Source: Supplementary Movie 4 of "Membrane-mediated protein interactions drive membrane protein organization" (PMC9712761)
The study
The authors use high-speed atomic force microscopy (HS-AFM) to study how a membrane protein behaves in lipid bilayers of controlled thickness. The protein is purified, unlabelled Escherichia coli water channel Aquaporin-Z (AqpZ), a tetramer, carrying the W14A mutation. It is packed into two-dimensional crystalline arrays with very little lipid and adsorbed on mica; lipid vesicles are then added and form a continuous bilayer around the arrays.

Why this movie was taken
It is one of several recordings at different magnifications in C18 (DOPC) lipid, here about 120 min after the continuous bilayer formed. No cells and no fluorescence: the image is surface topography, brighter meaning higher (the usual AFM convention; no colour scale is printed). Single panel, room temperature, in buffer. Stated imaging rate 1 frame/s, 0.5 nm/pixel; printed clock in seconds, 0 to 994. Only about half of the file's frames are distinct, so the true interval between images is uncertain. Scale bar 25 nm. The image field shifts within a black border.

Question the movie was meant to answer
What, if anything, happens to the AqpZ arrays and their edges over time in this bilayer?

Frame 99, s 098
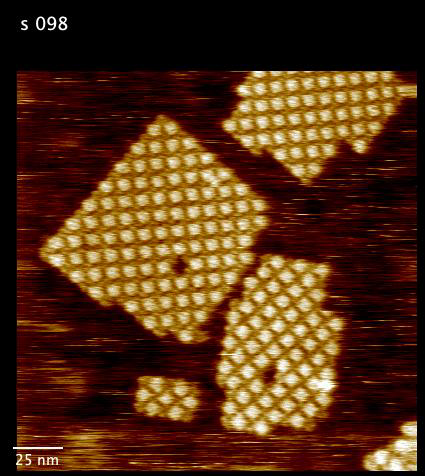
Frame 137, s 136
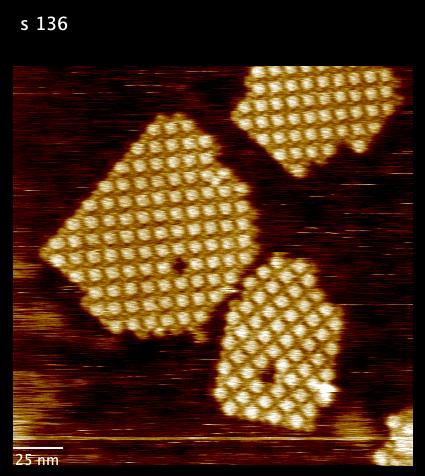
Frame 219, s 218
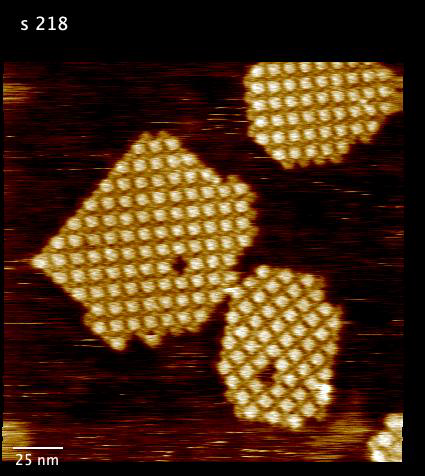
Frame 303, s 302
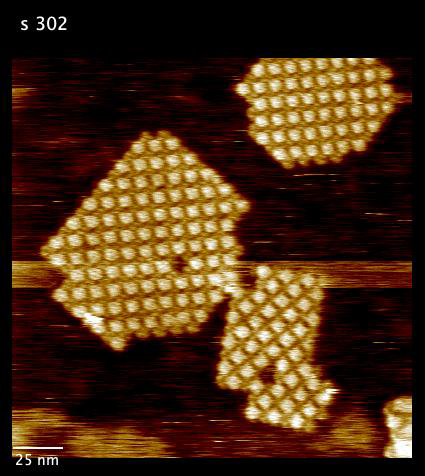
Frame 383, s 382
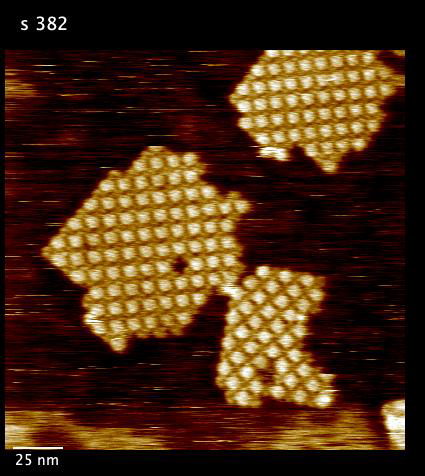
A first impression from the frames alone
Array orientations differ by about 30°, as expected if fourfold AqpZ lattices align on sixfold mica. Seen: the central and upper lattices are parallel within about a degree, the lower-right lattice is turned by about 30°, and the small cluster jumps by about 30° in one step at 56-58 s, which makes it parallel to the lower-right array although lipid separates them. The later lower-right raft turns about 18° and then back about 15°. Established: mica has a pseudo-hexagonal surface, and a square lattice on a hexagonal support has equivalent orientations every 30°. Inference: the arrays may sit in preferred azimuths set by the support, with rafts hopping between them and passing only briefly through others. The notes treated the match as chance. The sample here is four or five lattices, so chance is still possible.

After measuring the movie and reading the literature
Protein arrays favour orientations 15 degrees apart
In three recordings of square water-channel arrays in a fluid lipid bilayer, 21 of 22 arrays point within 2.5 degrees of directions spaced 15 degrees apart that were fixed from a fourth recording, and three small pieces were seen to jump onto such directions; the mica crystal beneath is the likely but untested cause.

AqpZ packs into a square lattice, and here its arrays lie in fluid DOPC above mica. The first reader saw orientations about 30 deg apart and suspected the mica. Two tests of that cause could not be run: mica is not imaged, and no other support was used. What follows is a measured pattern with an inferred cause.

In the main movie the upper array is parallel to the central one (-0.3 deg) and the lower-right array is turned by -30.2 +/- 0.2 deg over 97 frames. The small cluster is at -1.2 deg until 56 s and at -30.8 deg from 58 s, with lipid between it and its neighbours. The later raft sits at -30 deg, spends about ten clock seconds at -12 to -15 deg, then returns to -30 deg.

The other recordings make the 15 deg stop meaningful. After correcting image distortion, arrays in Movies 2 and 3 lie at about 25, 55 and 84 deg, with a minority near 37-41 and 68 deg. Movie 1 after fusion, measured after this pattern was noticed, shows both families (9 arrays, p = 0.00003). With the phase taken only from the main movie, 21 of 22 arrays in Movies 1-3 fall within 2.5 deg of a 15-deg comb (p < 1e-6); eight distinct orientations still give p = 0.0002. The proposed 30-deg period alone fits less well. Three pieces made four hops, all ending on comb angles.

Against this, one Movie 2 array sat 5-6 deg off the comb for 21 frames before hopping onto it. A large Movie 1 array was off it before lipid, two poorly fitted regions would make the count 21 of 24, and in Movie 2 one lattice direction is often weak. The C20 movie scatters. Movie 7 is one pair, 30.5 deg apart at another phase. Movies 1-3 may share arrays.

A square lattice on a sixfold mirror-symmetric surface should show these two interleaved families (geometry). Grain inheritance and neighbour contact do not predict hops that end on the comb. I favour steering by mica through the thin buffer layer, about 75%. Alignment may arise at adsorption, since 3 of 4 arrays were on the comb before lipid.

The searched text and Figs 1-2 do not report orientation. Protein epitaxy on mica is known, for example amyloid fibrils; four searches found no lipid-embedded membrane-protein case. I call it a new case of a known kind. The decisive test is to image the mica lattice in the same field and repeat on a non-crystalline support.

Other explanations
1. Chance among few lattices (first-stage notes): p < 1e-6 for 22 arrays, 0.0002 for 8 distinct orientations. About 3%.

2. Inheritance from grains of one parent sheet: could explain central and upper being parallel, grains being on the comb before lipid, and repeats of one phase if Movies 1-3 share arrays. It does not explain four hops that end on comb angles. About 10% as main cause.

3. Array-to-array contact (preferred grain boundary): isolated arrays obey the comb and separate fields share the phase. Cluster and raft had neighbours within a few nm, so contact may help trigger hops. About 5%.

4. Scan-direction, pixel or distortion artefact: pixel size differs between movies at one phase; off-comb angles are recovered (Movie 2 array at 0 deg, Movie 1 early array at about 18 deg); Movie 7 has another phase, though on two arrays and with unknown scan rotation. Tip force may trigger hops. About 6%.

5. A lipid-ordering template: the lipids melt below 0 C (supplement), so unlikely. About 1%.

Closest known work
PMC11476711 (opened, searched passages): amyloid beta 25-35 fibrils grow epitaxially on mica in three directions tied to its oxygen hexagons. Same: mica symmetry sets the azimuth of a protein assembly. Different: fibrils bound directly through charged groups, no lipid, no hopping rafts, no square lattice. Left as new: azimuthal preference of membrane-protein arrays inside a fluid bilayer, two families 15 deg apart, and hops between them.
PMC12058615 (not opened): hexagonal DNA origami lattices on mica by HS-AFM; the listing mentions no registry with mica.
PMC4560778 (not opened): DNA origami lattices on a mica-supported bilayer, mobile units.
PMC5449048 (not opened): review of substrate effects on supported bilayers through a 1-2 nm water layer.
Four searches (31-33, 38) of titles and abstracts found no membrane-protein case; older 2D-crystal literature may be missed.

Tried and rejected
- First fits on Movies 1-3 without stretch correction lost many arrays; replaced by a fitted metric and hand-placed regions over many frames. Arrays were grouped into units by hand.
- Two runs gave no output.
- The 30-deg period that the first reader proposed is weaker: pooled p = 0.003, Movies 2+3 p = 0.06, and Movie 1 late alone p = 0.88, because about a third of the arrays sit in the 15-deg family.
- Periods of 45, 22.5 and 18 deg: p 0.44-0.61.
- Poor fits left out of the statistics: Movie 1 early RB_l, TopL, Smr; late BR, Ledge. Two Movie 1 late arrays (R, LBl) rely on one lattice vector.
- Movie 1 before lipid does not give a significant comb by itself (4 arrays, p = 0.36).
- A claim that alignment appears only after lipid fusion was dropped: 3 of 4 arrays were on the comb before.
- Clock seconds were not used as true dwell times.

